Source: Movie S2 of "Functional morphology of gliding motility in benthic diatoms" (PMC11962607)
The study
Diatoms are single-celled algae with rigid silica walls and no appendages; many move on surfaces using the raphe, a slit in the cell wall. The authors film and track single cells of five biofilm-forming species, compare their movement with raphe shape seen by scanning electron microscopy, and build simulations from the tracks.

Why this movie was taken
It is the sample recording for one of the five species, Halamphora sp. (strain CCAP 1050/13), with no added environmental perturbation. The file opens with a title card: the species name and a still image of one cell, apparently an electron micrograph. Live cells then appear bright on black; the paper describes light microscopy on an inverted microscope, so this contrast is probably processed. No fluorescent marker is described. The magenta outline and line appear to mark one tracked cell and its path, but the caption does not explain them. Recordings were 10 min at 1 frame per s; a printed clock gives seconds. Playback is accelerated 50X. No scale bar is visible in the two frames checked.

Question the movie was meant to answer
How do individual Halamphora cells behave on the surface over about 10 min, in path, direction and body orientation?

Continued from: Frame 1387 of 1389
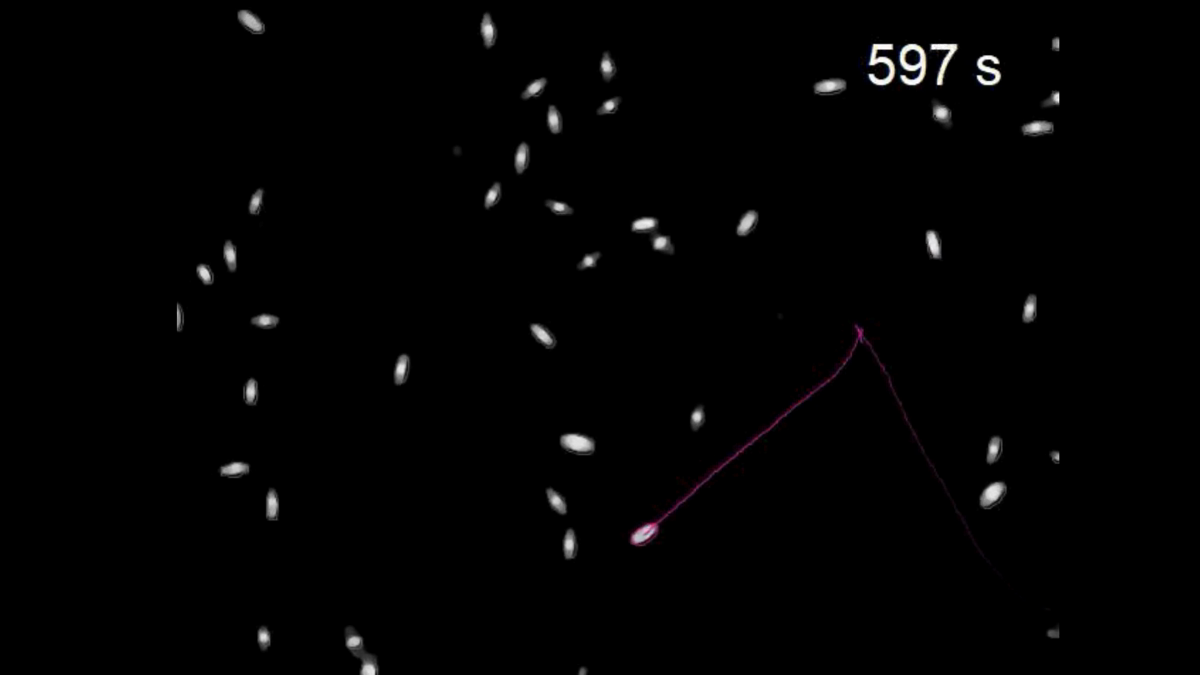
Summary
*Halamphora* has a rigid silica wall and no flagella, so its traction must act at the surface. In related diatoms, actin–myosin is thought to pull mucilage strands along the raphe; neither motors nor strands are visible here. Gliders travelled mostly lengthwise at about 0.3–1.8 µm/s, in different directions among resting cells, which rules out flow as the main driver.

From 15 to 198 s the tracked cell ran about 250 µm at a steady 1.4 µm/s along a gentle arc. It reversed near 310 s, and again at 435–456 s after dithering back and forth, when its axis turned about 85° clockwise, mostly within a minute. It then ran nearly straight to 597 s at about 0.9 µm/s. Other cells reversed too, nearly always with a clockwise swing. Contacts ended in passing, displacement or pivoting, and two gliders travelled together for about 80 s before parting. Most cells never visibly moved. The second half of the movie magnifies and replays the same recording.

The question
The movie answers this largely for active cells. They combine long, straight or gently curved runs, kept roughly parallel to the body axis, with occasional reversals in which the former rear pole leads. Sharp turns cluster around reversals or contacts, although some cells rotate in open space. Frames 811–985 show the long run, frame 1159 the first reversal's outcome, and frames 1333–1387 the second reversal and straight departure. Frames 337, 511 and 685 show other cells reversing.

Identities are less certain where outlines merge. The raphe and strands are unresolved, so the movie cannot show why cells turn or reverse.

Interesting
1. Reversals turn cells clockwise in this view: all 15 that could be followed automatically, in nine cells, swung by about 20–65° within half a minute on either side, though two small cells turned clockwise for most of the recording. Steady runs turned either way and little. Some cells kept the same sense through a reversal, though backing along one fixed arc should flip it. I am confident of the pattern, unsure of the cause. In *Craspedostauros*, interference reflection imaging tied reorientation to switching between one and two raphe branches (PMC13056149); the same imaging here could show whether one branch takes over at each reversal.

2. In the wide view, 55 of 76 outlines have the same position and angle at 24 and 576 s. They may be firmly attached, have idle motors, or lie with their raphes off the surface. The rest is clear, the reason unknown. Hours-long tracking, side-view imaging, detachment by controlled flow and viability staining could separate these.

3. One glider met the same resting cell twice, at about 420 and 579 s, and pivoted counterclockwise both times, about 35° in 3 s on the second (frame 727, replayed by frame 1387), while its neighbour stayed put. Off-centre traction may turn contact into redirection, helping cells spread. I am moderately sure contact caused it, because the cell was already turning before the second contact. Microfabricated posts at set impact angles, with and without an actin inhibitor, would test this.

